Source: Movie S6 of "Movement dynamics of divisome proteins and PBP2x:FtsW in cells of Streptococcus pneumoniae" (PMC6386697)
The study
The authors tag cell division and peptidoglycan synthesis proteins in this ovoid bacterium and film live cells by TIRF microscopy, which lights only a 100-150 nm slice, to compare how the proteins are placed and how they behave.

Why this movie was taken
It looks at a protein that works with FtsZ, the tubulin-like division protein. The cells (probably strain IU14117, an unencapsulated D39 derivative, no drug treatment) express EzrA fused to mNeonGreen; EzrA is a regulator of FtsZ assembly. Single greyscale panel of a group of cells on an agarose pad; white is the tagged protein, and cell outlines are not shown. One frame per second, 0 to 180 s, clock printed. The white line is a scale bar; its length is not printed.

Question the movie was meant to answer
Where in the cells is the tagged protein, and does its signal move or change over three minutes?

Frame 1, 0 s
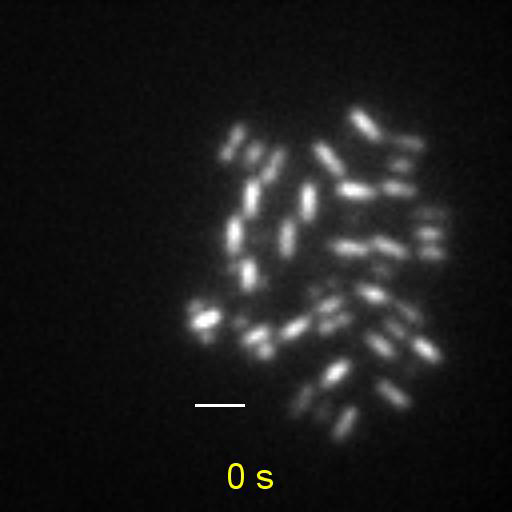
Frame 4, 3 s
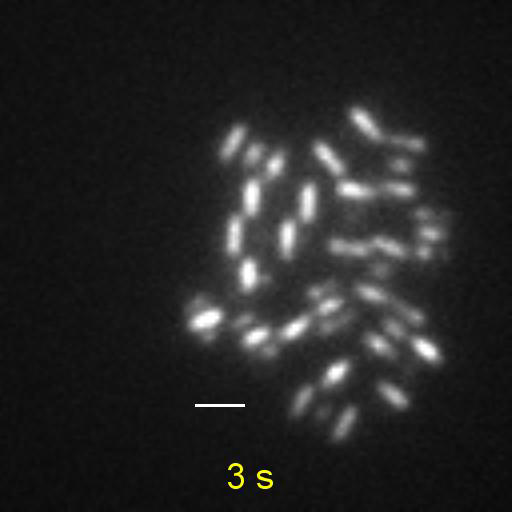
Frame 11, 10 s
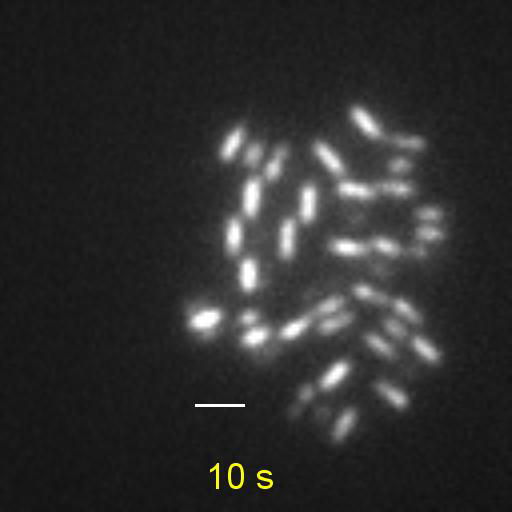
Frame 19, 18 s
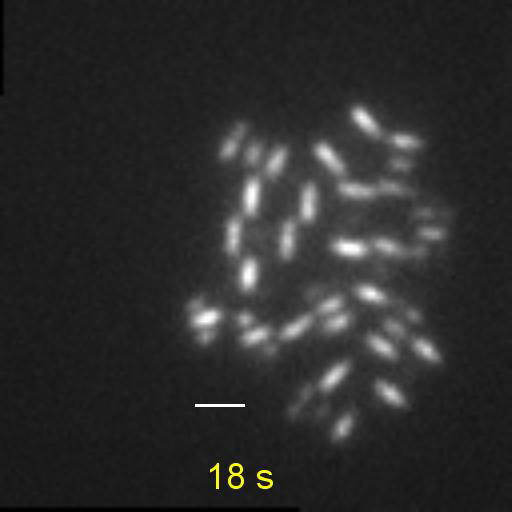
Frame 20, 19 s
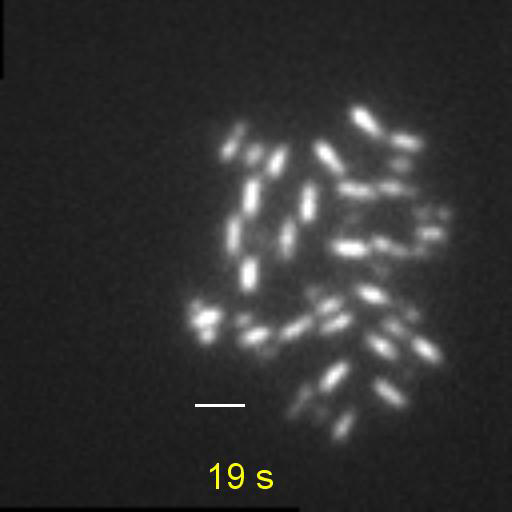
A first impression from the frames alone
Dim, compact EzrA dots between two bright rings look steady, unlike equally dim flanking bands. Seen: several sets are bar-dot-bar, with a small, weak spot between two longer, brighter bars. This is the reverse of the bright-septum, weak-flank sets that the notes follow. The upper-left and top-right dots keep their place and compact shape for most of the movie, while the bars beside them fill and empty. The dots between the two right-hand pairs fade out. Established: late in division FtsZ and its regulators leave a constricting septum for the daughters' equators. Inference: the dots are nearly closed septa holding a residual EzrA pool. If so, being dim does not by itself make EzrA dynamic. Sparse flanks flicker because filaments move there, whereas closing septa may hold short filaments or a less mobile EzrA pool.

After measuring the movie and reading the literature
Dim closing-septum dots flicker less than new rings
In one field of dividing pneumococci, five of seven faint EzrA dots lying between two rings flicker less than all seven dim newly forming bands measured, yet most dots fade over three minutes, and why they flicker less was not tested.

Late in division a pneumococcus carries three parallel bands: the closing septum in the middle and the future equators of the two daughters. The first reader saw sets whose middle band is a dim dot and thought these dots steadier than the dim bands that flank young, bright septa.

This is true of most dots, not all. With lamp flicker, drift, haze and pixel noise removed, five of seven dots fluctuate by 8-19%, below all seven dim flanks (28-45%). Against this, the dot above the lower pair reads 34% and vanishes, and another is too faint to judge. Only three of the five steady dots overlap the flanks in brightness. Against their own bars the contrast is weaker: the top-right dot is not separable and the dot below the lower pair is less steady. Controls worked: constant spots injected at empty sites read 4-10%, and spots given a real flank trace read 29-43%. The dots are not constant in level: six of seven fade relative to the field, while five of seven flanks brighten.

In other movies, six of six FtsA, two of four FtsZ and three of five EzrA middle spots were steady by similar, looser comparisons; the faintest were not.

No outlines exist for sm06, so that the dots are closing septa is inferred. The best support is sm04, where outlines put such dots near the pinch of dividing cells, by eye.

The proposed cause, short filaments or a less mobile pool, is untested. A closing ring is small, falls inside one blur spot and is lifted off the glass, so it may look dim while well filled. In a toy model a constant number of moving filaments on a 100 nm ring fluctuates by 2-14%; a few that form and vanish at random fluctuate by 22-48%. This speaks against a sparse remnant but not between a dense dynamic ring and a slowly exchanging one, and the model overpredicts flicker in bright septa.

Most of this is known. The paper says residual EzrA and FtsA stay at septa, draws late septal filaments and shows a steady mature FtsZ septum between fluctuating nascent rings. PMC8687745 describes a small dot of EzrA and FtsZ at the closing septum. What is left is the flicker comparison itself, from one field. FRAP or single-molecule EzrA in upright closing septa would test the cause.

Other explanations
1. Less mobile or slowly exchanging EzrA pool (about 30%). For: few randomly assembling filaments would flicker more; an unrefreshed pool would bleach faster than the field, as 6 of 7 dots do. Against: not needed if the ring is dense; fading is equally loss of EzrA or lifting from the glass. Not testable here.
2. Haze from neighbouring rings making a false steady dot (about 5% for the main dots). Against: empty sites fit below 1 and injected flicker is recovered. It may still dominate the faintest dots.
3. Blur along a short object. Partly true, but flanks integrated over the whole band still give 0.28-0.45.
4. Poles or contacts between separate cells (about 10%). Against: geometry and the sm04 outlines; not testable in sm06.
5. Selection by my hand-placed ROIs (about 10%): the five extra trios and sites were picked by eye before flicker was fitted, but not blind to the CV map of a check.
6. Noise, lamp flicker, drift: controlled.

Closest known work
Nearest: PMC8687745 (opened, passages only): Stage 4 cells 'sometimes leaving a small dot of each protein [EzrA, FtsZ] at the closing septum'; septal density too great to resolve dynamics. Same structure and place; no dot flicker in the passages read.
PMC6386697 (opened, source): same residual septal EzrA, and for FtsZ the same contrast of steady mature septum with nascent rings; no comparison of dim late dots with dim nascent bands found.
PMC12288466 (opened, passages only): S. suis EzrA shares dynamics with FtsZ over the cycle; no late-dot fluctuation in the passages read.
PMC8079713, PMC10994846: search abstracts only, other organisms.
Left as new: only the flicker comparison of late dots with dim nascent bands (5 of 7 dots here).

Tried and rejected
Per-pixel CV map: agreed, but haze dilutes it, so I used template fitting. First injection script crashed; repeated in a check. 1/sqrt(amount) scaling from mature septa: predicts about 0.14 near total 50, close to the dots, but only 0.1-0.2 for flanks, well below measured, so brightness alone does not set flicker; equally, the dots need no special explanation under this scaling. Toy model with and without random turnover: cannot decide the mechanism. The 540 s FtsZ dots read 0.15, 0.61, 0.71 and 0.14, the middle two after fading to zero; not used because the mean approaches zero.

